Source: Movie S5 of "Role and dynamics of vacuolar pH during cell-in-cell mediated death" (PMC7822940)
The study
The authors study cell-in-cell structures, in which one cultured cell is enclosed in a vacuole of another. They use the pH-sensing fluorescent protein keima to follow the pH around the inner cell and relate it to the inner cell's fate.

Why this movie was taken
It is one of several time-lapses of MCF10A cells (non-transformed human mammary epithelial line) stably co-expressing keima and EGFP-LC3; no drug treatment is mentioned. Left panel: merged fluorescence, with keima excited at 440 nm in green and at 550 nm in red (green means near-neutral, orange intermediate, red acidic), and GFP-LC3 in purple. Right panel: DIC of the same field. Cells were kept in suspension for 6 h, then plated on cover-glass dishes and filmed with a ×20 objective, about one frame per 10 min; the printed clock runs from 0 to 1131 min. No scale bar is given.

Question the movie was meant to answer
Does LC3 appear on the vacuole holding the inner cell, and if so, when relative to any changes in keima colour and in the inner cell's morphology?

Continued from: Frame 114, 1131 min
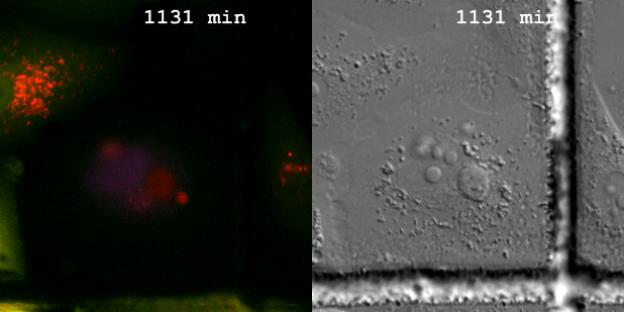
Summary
In entosis, one MCF10A cell encloses another in a vacuole, which lysosomes can acidify and use to digest the inner cell. Two structures behaved differently here. The original host carried a round, unfragmented inner cell through repeated protrusion and contraction. Its pliable vacuole developed prominent cell-free spaces (210–320 min). The inner cell's LC3 signal fell by more than half while its 440 nm keima did not, so it never clearly acidified before leaving view at about 370–430 min.

The elongated neighbour held an LC3-free, granular body from the start, a presumed corpse or dying inner cell whose engulfment was not seen. It acidified mostly from 70 to 120 min and stayed acidic through 330 min. At 340 min it neutralised (550 nm keima down by half, 440 nm up), then lost nearly all keima by 350–360 min. A smaller vacuole gained an LC3 rim by 360 min. LC3 then ringed the corpse's vacuole (clear at 390, strongest at 400–410, essentially gone by 430 min), while acidic keima returned from about 400 min to about a fifth of its earlier level, probably through lysosome fusion. The corpse stayed acidic and its DIC texture slowly smoothed to 1131 min, consistent with digestion inside a living, motile host.

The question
Partly answered. LC3 does appear, transiently, on the elongated neighbour's corpse vacuole. Its ring (390–410 min) follows neutralisation and keima loss (340–350 min), precedes or overlaps re-acidification (from about 400 min), and is gone by 430 min. The corpse was already granular in DIC; it tightened by 430 min and smoothed from about 641 to 1131 min, so the visible breakdown followed LC3. At the first acidification, host LC3 rose around the body at 70–80 min as its outline contracted, but no brighter than nearby cytoplasm and without a distinct rim; a faint or brief coat cannot be excluded. In other work LC3 coats entotic vacuoles rapidly and briefly, with LAMP1 about 30 min later (PMC10907354), which fits the second episode. This order does not show that LC3 causes acidification or death. The originally tracked inner cell showed no ring while visible, and its fate is unknown.

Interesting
First, the corpse's vacuole neutralised before LC3 arrived, then re-acidified with little of its keima left. It may have leaked and resealed; raised pH or damage can trigger LC3 lipidation through V-ATPase and ATG16L1 (PMC9604538). The order is clear, but the cause is a guess from one cell. Galectin-3 and dextran reporters would test for damage and leakage; ATG16L1 mutants lacking V-ATPase-dependent lipidation would test the trigger.

Second, two further acidic compartments had different histories. The smaller vacuole lost LC3 by about 380 min as weak acidity appeared, then shrank to a compact sphere that stayed separate to the end. Another acidic body came along the ridge (200–240 min), joined the neighbour's tail by 260 min, met the corpse at about 841 min and probably slid past it and across the nucleus by 1131 min. The first track is fairly sure; the second is less certain at 901–931 min, when the body overlaps the corpse. Confocal stacks with a membrane marker would separate passage from fusion.

Third, the original host's vacuole kept wide spaces while its inner cell stayed near neutral. Fluid entry may delay digestion or permit escape; I am unsure. Volume imaging with PIKfyve inhibition, tracking inner-cell fate, could test this.

